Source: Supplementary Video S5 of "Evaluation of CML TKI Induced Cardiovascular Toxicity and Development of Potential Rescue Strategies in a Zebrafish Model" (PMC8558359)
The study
The authors treat zebrafish embryos with tyrosine kinase inhibitors (TKIs) used or being developed for chronic myeloid leukemia, and examine embryo morphology, blood vessel pattern and blood circulation.

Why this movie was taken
It is one of a set of live videos, one per treatment, used to check circulation. The dechorionated embryo was kept in E3 medium with 10 µM dasatinib, an approved TKI, from 2 to 4 days post fertilization (dpf) and examined at 4 dpf; DMSO is the negative control in the study. The line used is Tg(kdrl:EGFP), with GFP in endothelial cells, but this view appears to be ordinary transmitted light, with natural colours and no fluorescent marker visible. Live videos were taken on a Zeiss Axio Zoom V16 stereo zoom microscope. Single panel, side view of part of the trunk. Frame interval, playback speed and scale are not given.

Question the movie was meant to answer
What is the state of blood circulation in the trunk of an embryo treated with dasatinib?

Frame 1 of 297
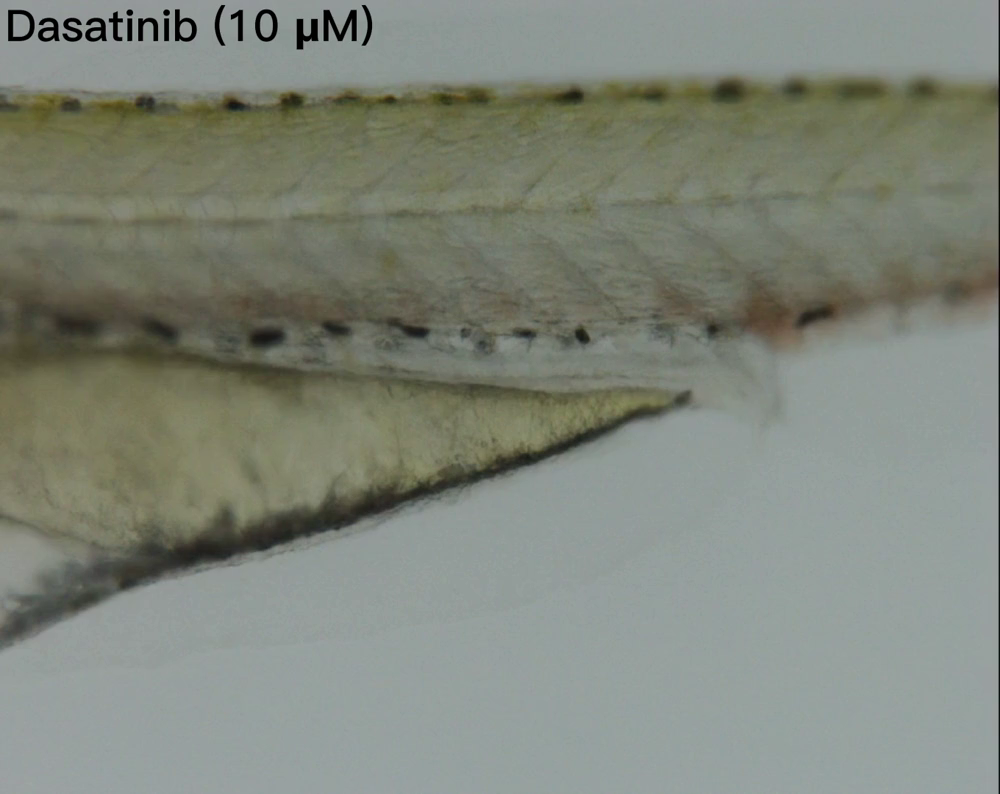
This is the trunk of a 4 dpf zebrafish, head end toward the deep yolk and tail toward the vent. Chevron-shaped muscle segments flank the notochord; beneath them run the dorsal aorta and, below it, the posterior cardinal vein, with the gut and then the yolk extension further ventral. Normally the heart drives blood tailward in the aorta in pulses, and it returns headward through the caudal and cardinal veins, with intersegmental vessels linking the two circuits. Haemoglobin gives erythrocytes their own contrast here, so blood can be followed without the endothelial GFP.

The experiment asks whether that flow survives two days in dasatinib, which inhibits ABL and SRC-family kinases, among others. SRC-family kinases help control endothelial junctions and adhesion, so the drug could disturb vessels directly, or slow flow by weakening the heart.

The embryo has a patterned axis with muscle segments and pigmented melanophores. Its erythrocytes lie in broken patches at the level of the cardinal vein, just above the gut, and more densely behind the vent; no blood-tinted band marks the aorta. In the study's DMSO video, aorta and vein are two continuous, even bands of blood. Blood collected on the venous side with an apparently empty artery suggests failing circulation, though one frame cannot show whether cells move. The yolk extension is a deep wedge, against a thin tube in the DMSO larva, possibly from delayed yolk use or swelling.

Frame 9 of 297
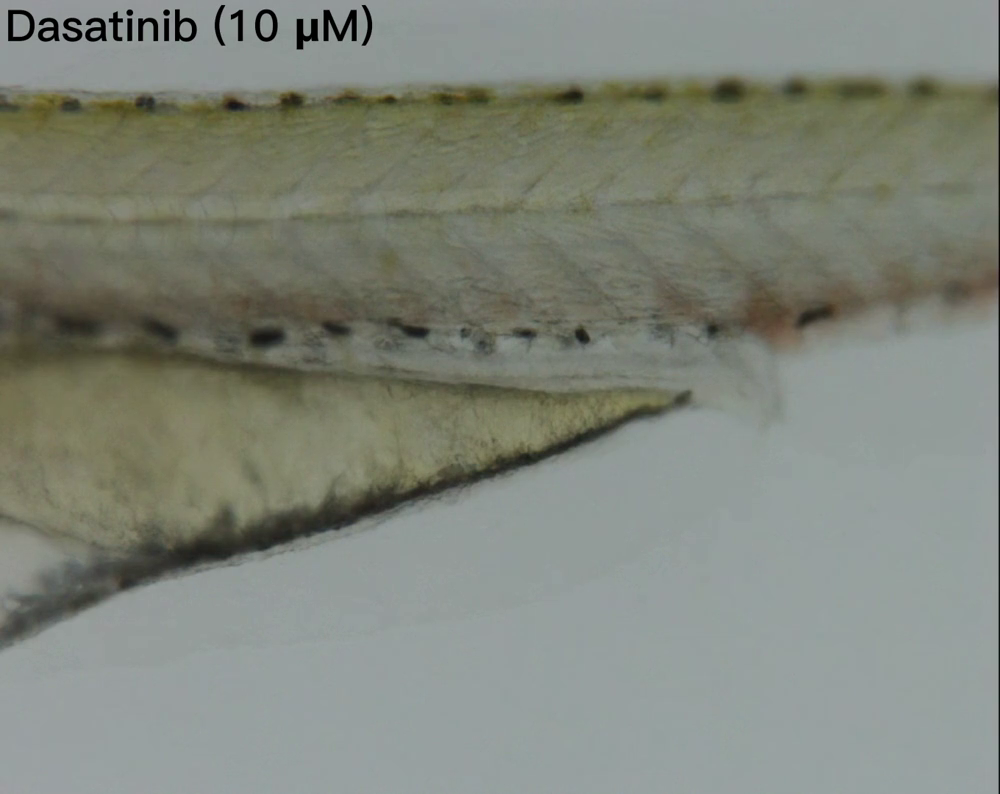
The venous blood shows no movement over these few frames. The erythrocyte patches above the gut and the denser one behind the vent keep their places and outlines, and no cell group can be followed headward. The aorta still shows no blood column to follow. The slight changes in texture within the patches are no larger than the flicker between neighbouring frames.

Erythrocytes that are stalled or creeping in the vessels would produce this. Even this short stretch is informative, because in the study's DMSO video, at similar magnification, clusters in the cardinal vein shift by about a third of a muscle segment within four frames. Normal flow at the same playback speed should therefore already show. Creeping cells would need longer to reveal themselves.

The trunk muscle is still and the gut shows no clear movement yet, so body movement is not hiding any flow.

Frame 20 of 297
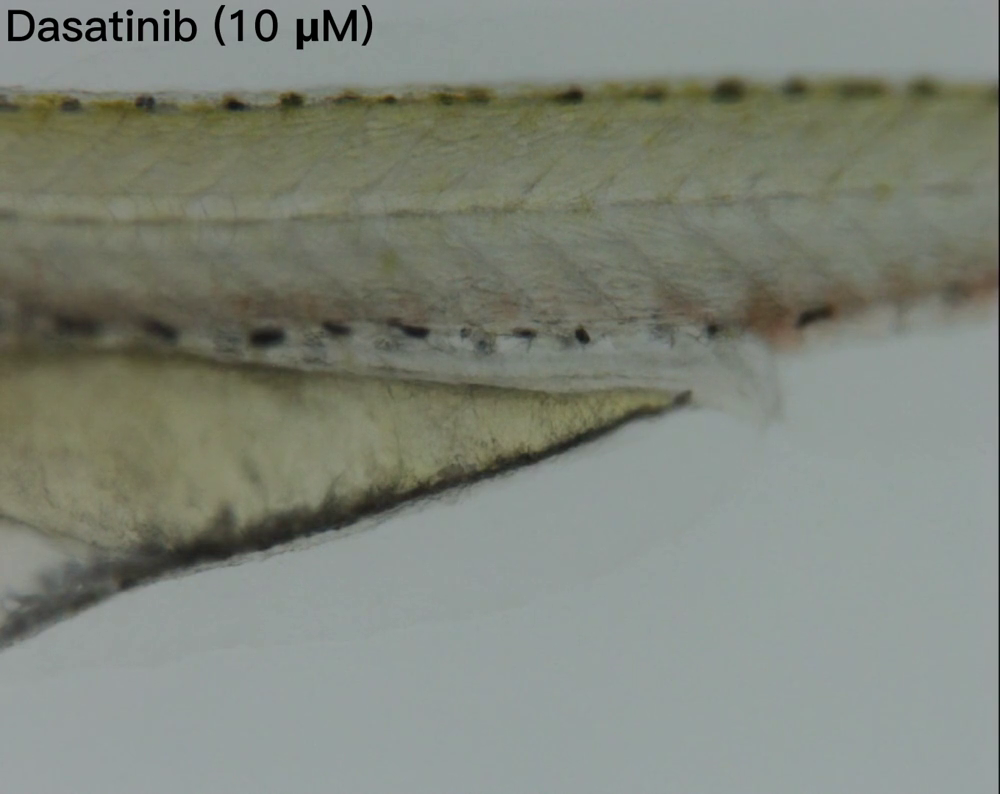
The cardinal vein still carries no visible blood flow, and the aorta shows no blood column. The dense pool of erythrocytes behind the vent keeps its outline. Along the trunk, the faint patches above the gut differ slightly in grain from before, but no group of cells can be followed from one moment to the next.

The longer unchanged stretch favours stalled blood over a fine, steady stream. In the study's DMSO video, streaming cells keep the tint of both axial vessels changing from frame to frame, tailward in the aorta and headward in the vein; here the tint varies no more than in empty medium. Zebrafish hearts at this age usually beat two to three times per second, so 20 frames at ordinary video rates would span a beat or more, but this movie's frame rate is unknown. Even if flow has stopped, this view cannot separate a failing heart from blocked or leaky vessels.

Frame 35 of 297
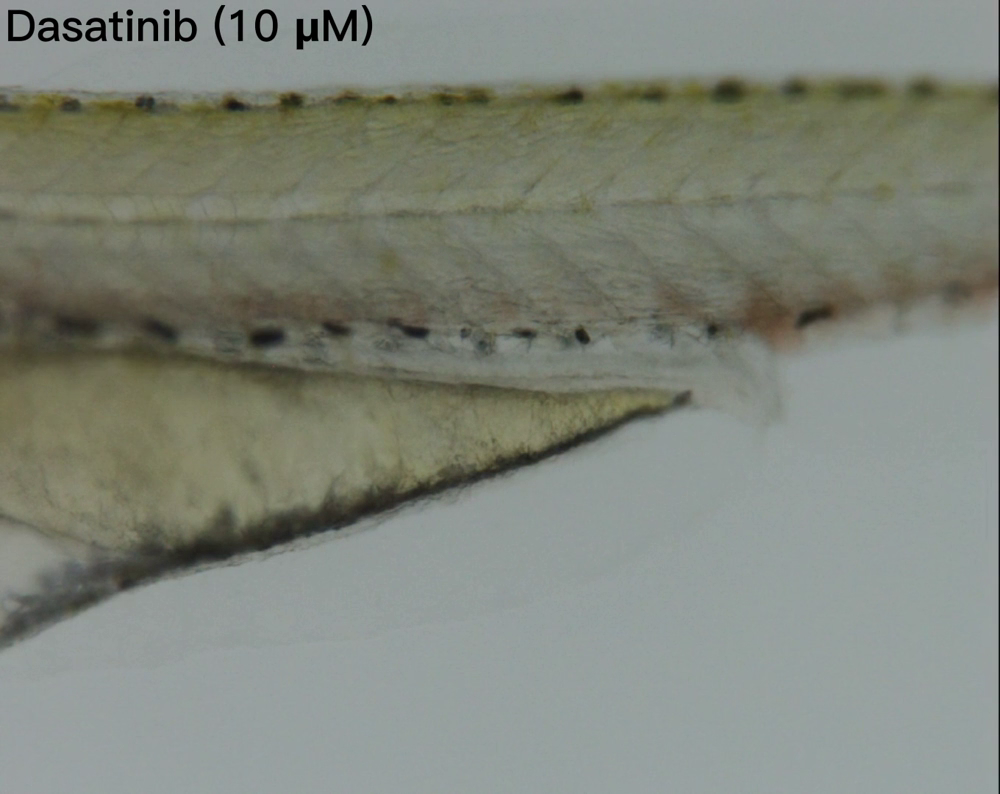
The trunk blood remains still while the gut region begins to move. The upper yolk margin just under the gut slides slightly tailward and upward, at a level a few muscle segments ahead of the vent, while the muscle beside it holds its place. So local a movement is probably the start of a slow gut contraction pressing on the yolk, rather than a shift of the whole body.

The faint erythrocyte patches above the gut look slightly redder in this frame, but their tint flickers this much between neighbouring frames and has no direction, so it is not evidence of transport. The dense pool behind the vent holds its outline. A pool can keep its shape while individual cells pass through it, but cells passing through would make its grain change, and it varies no more than the medium.

Moving gut muscle shows that this tissue is alive and contractile. It says nothing about the heart, which lies outside this view.

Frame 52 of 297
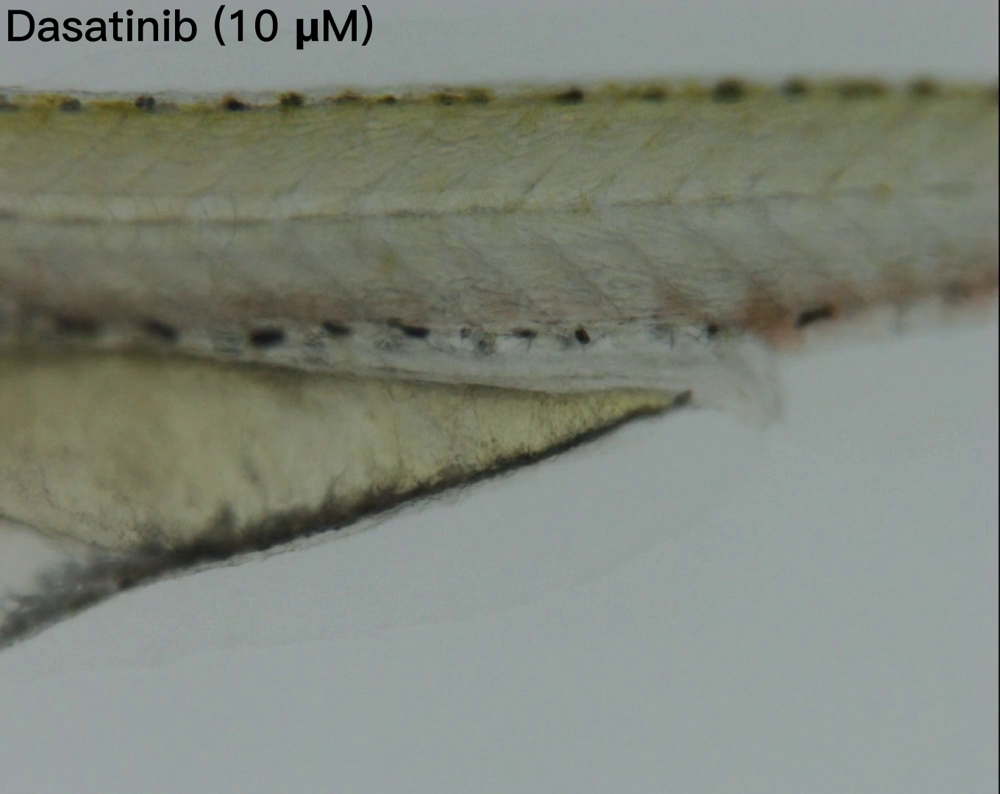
The trunk circulation still shows no transport. Erythrocytes behind the vent and above the gut keep the same distribution, and the extra redness I noted above the gut has not developed into a moving column, so it adds no support for flow. The upper yolk margin under the gut continues its slow tailward slide, which suggests the gut contraction is advancing.

Toward the head, a clear space separates the yolk's lower margin from the pigmented ventral body wall. It is steady throughout, and could be oedema fluid, which in zebrafish often accompanies poor heart function or leaky vessels. Other embryos exposed to dasatinib developed oedema together with loss of circulation [PMC8781212], which fits, but the space alone does not prove fluid build-up. The intact-looking muscle does not argue against failed flow, because zebrafish embryos this small can survive for four to five days without active circulation [PMC7554775], supplied by diffusion through the skin.

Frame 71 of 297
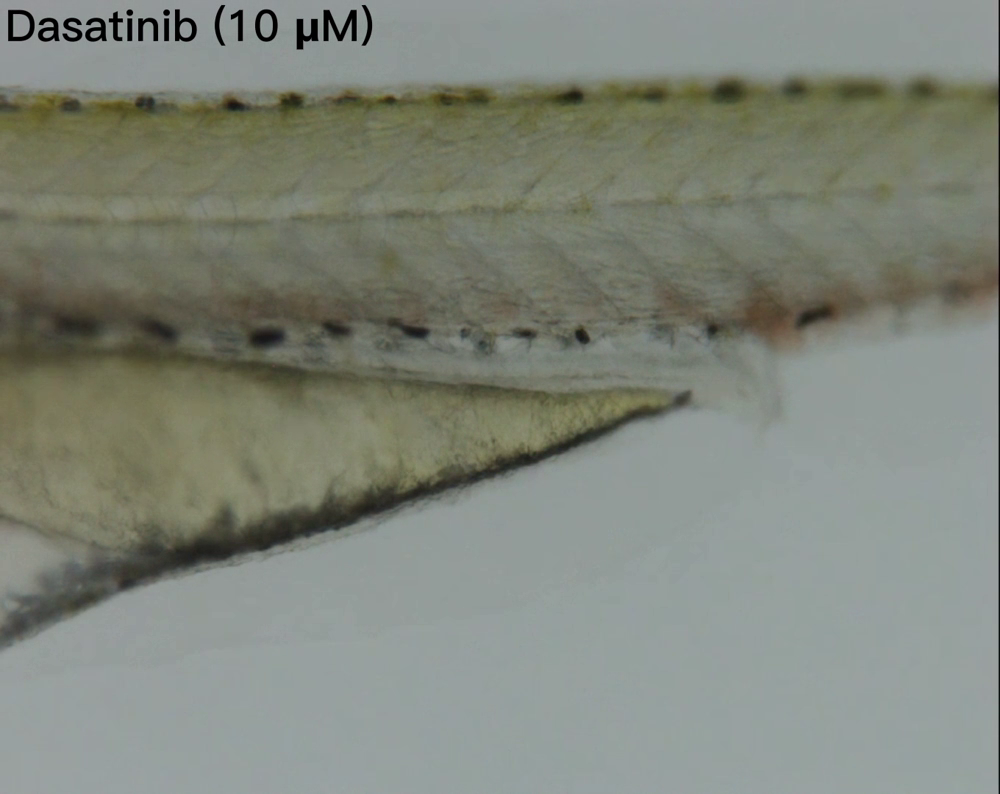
The trunk circulation did not visibly change. Erythrocytes remain in the same patches above the gut and in the pool behind the vent, with no front moving along the vein. The small differences in redness are again no larger than the flicker between neighbouring frames.

The persistence of paler stretches between the patches fits cells that have settled or stuck in place, since steady flow would carry clusters along and even out the column; the vein in the study's DMSO video is continuous and even. Overlying tissue could deepen the gaps, but it would not hide the changing grain of a stream in the patches themselves. Stalled or nearly stalled flow is therefore the best reading, with its cause (weak heart, blocked vessel or leakage) still open.

Under the gut, the shading on the upper yolk moves a little further tailward. The space under the yolk keeps its size, so any fluid there is neither visibly pulsing nor accumulating over this interval.

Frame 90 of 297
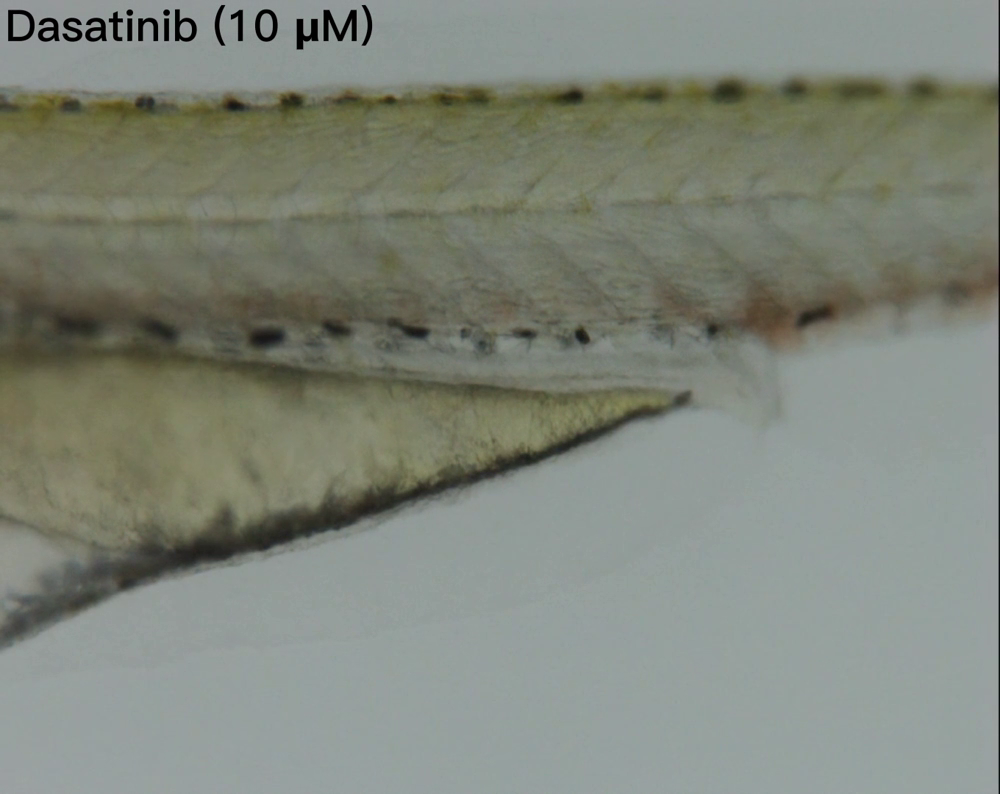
The gut contraction, if that is what it is, now shows a wave-like pattern. Where it began, the gut's lower margin has risen, while the next stretch tailward has been pushed down into the yolk, as expected when a ring of circular muscle narrows one part of the tube and fills the part ahead of it. By 4 dpf zebrafish guts normally make regular waves in both directions [PMC7859111].

The blood beside it does not move. Erythrocytes keep the same patchy distribution above the gut and the same dense pool behind the vent, with no cell group advancing along the vein. A fast, well-filled stream would not look like this: in the study's DMSO video even brisk flow makes the tint of the vein flicker well above the background, and here it does not. Slow, clumped blood drifting along the vessel is also unlikely, since a moving clump would have shifted the patch edges by now. That leaves nearly stationary cells, or at most a trickle.

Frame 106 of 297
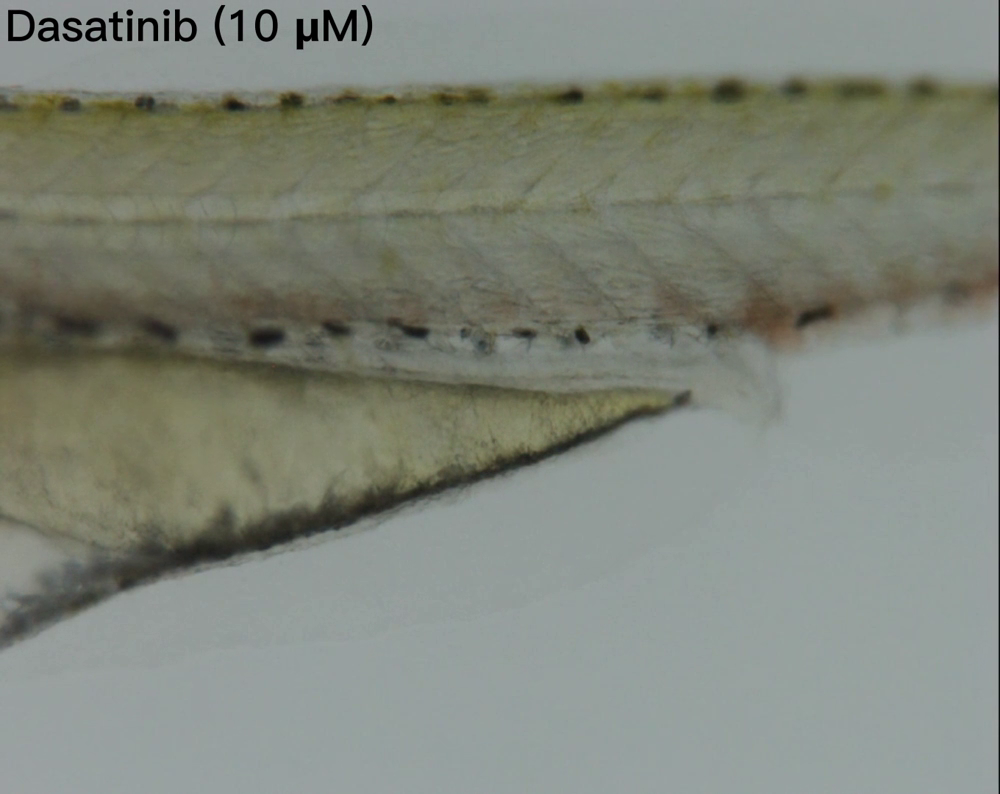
The trunk circulation did not visibly change. Erythrocytes keep the same patches above the gut and the same dense pool behind the vent, and no cell group travels along the vein.

The muscle segments between the axial vessels and the back show no blood lines where intersegmental vessels should run. These capillary-width vessels normally carry cells almost in single file, so their haemoglobin contrast is low, but in the study's DMSO video they can still be picked up as faint vertical tracks that flicker as cells pass. No such flicker appears here, so few or no cells are moving through them. That is lack of perfusion, not proof of vessel loss; the endothelial GFP that would show whether the vessels are present is not visible in this view.

The bulge under the gut continues to creep tailward along the upper yolk, so the gut muscle is active beside vessels that carry no visible flow.

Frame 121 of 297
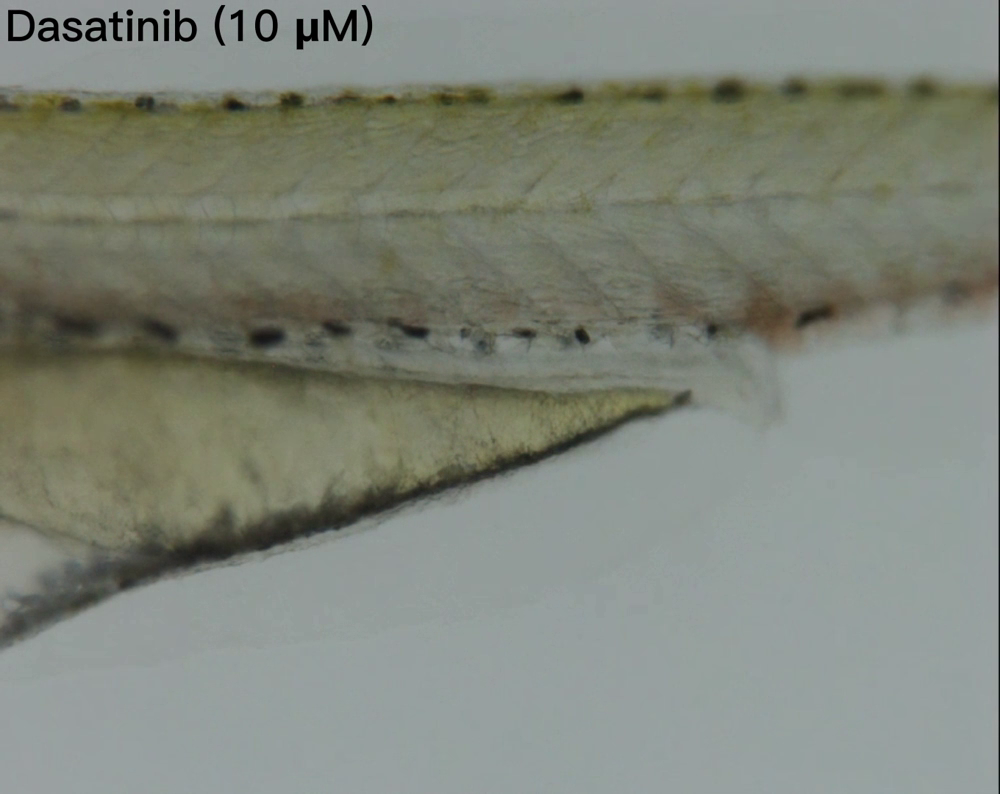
The trunk circulation did not visibly change. Erythrocytes keep the same patches above the gut and the same dense pool behind the vent, and no cell group passes along the vein. The differences inside the vessels are no larger than those in the empty medium outside the embryo, so they cannot be read as cells shuffling in place.

The pool behind the vent could in principle be normal crowding, because the caudal vein there begins as a branching plexus within the caudal haematopoietic tissue, where blood slows. That is less likely at this age: flow normally remodels the plexus into a uniform caudal vein by 60 hours [PMC8318303], and the same region of the study's DMSO larva shows a narrow, even band with no pool. Stalled blood, or a vein that failed to finish remodelling under weak flow, fits better.

The gut wave has moved the upper yolk margin further tailward.

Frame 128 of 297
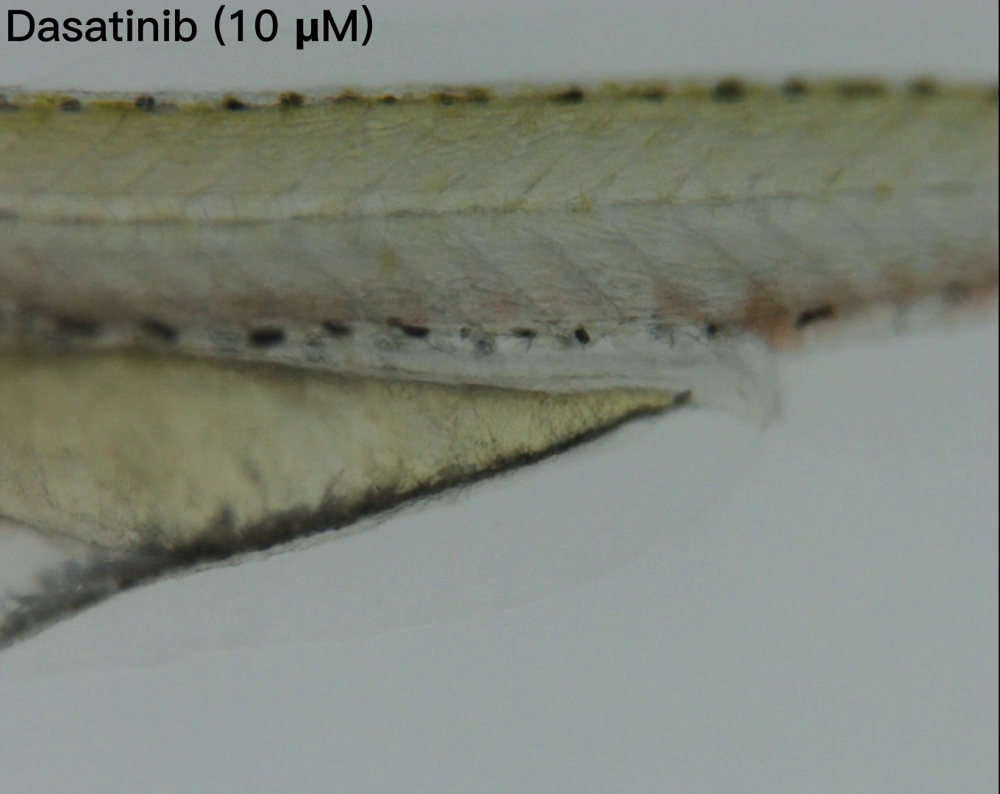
The trunk circulation did not visibly change. Behind the vent, erythrocytes keep the same dense pool and the same thinner band running tailward along the ventral edge. From one frame to the next, no cell group enters or leaves the pool or moves along the band, although the same vein in the study's DMSO video streams headward throughout.

The pool reaches the ventral margin of the body just behind the vent, which raises another possibility: some of these cells may lie outside the vessel. Blocking SRC-family kinases could plausibly weaken endothelial junctions or adhesion, and escaped cells would stay put. Without a visible vessel wall, this view cannot separate leakage from cells held in the caudal vein or its plexus. Leakage alone would not explain the still blood in the cardinal vein or the missing aortic column, so flow has probably failed more widely.

The slow gut wave is still under way above the yolk.

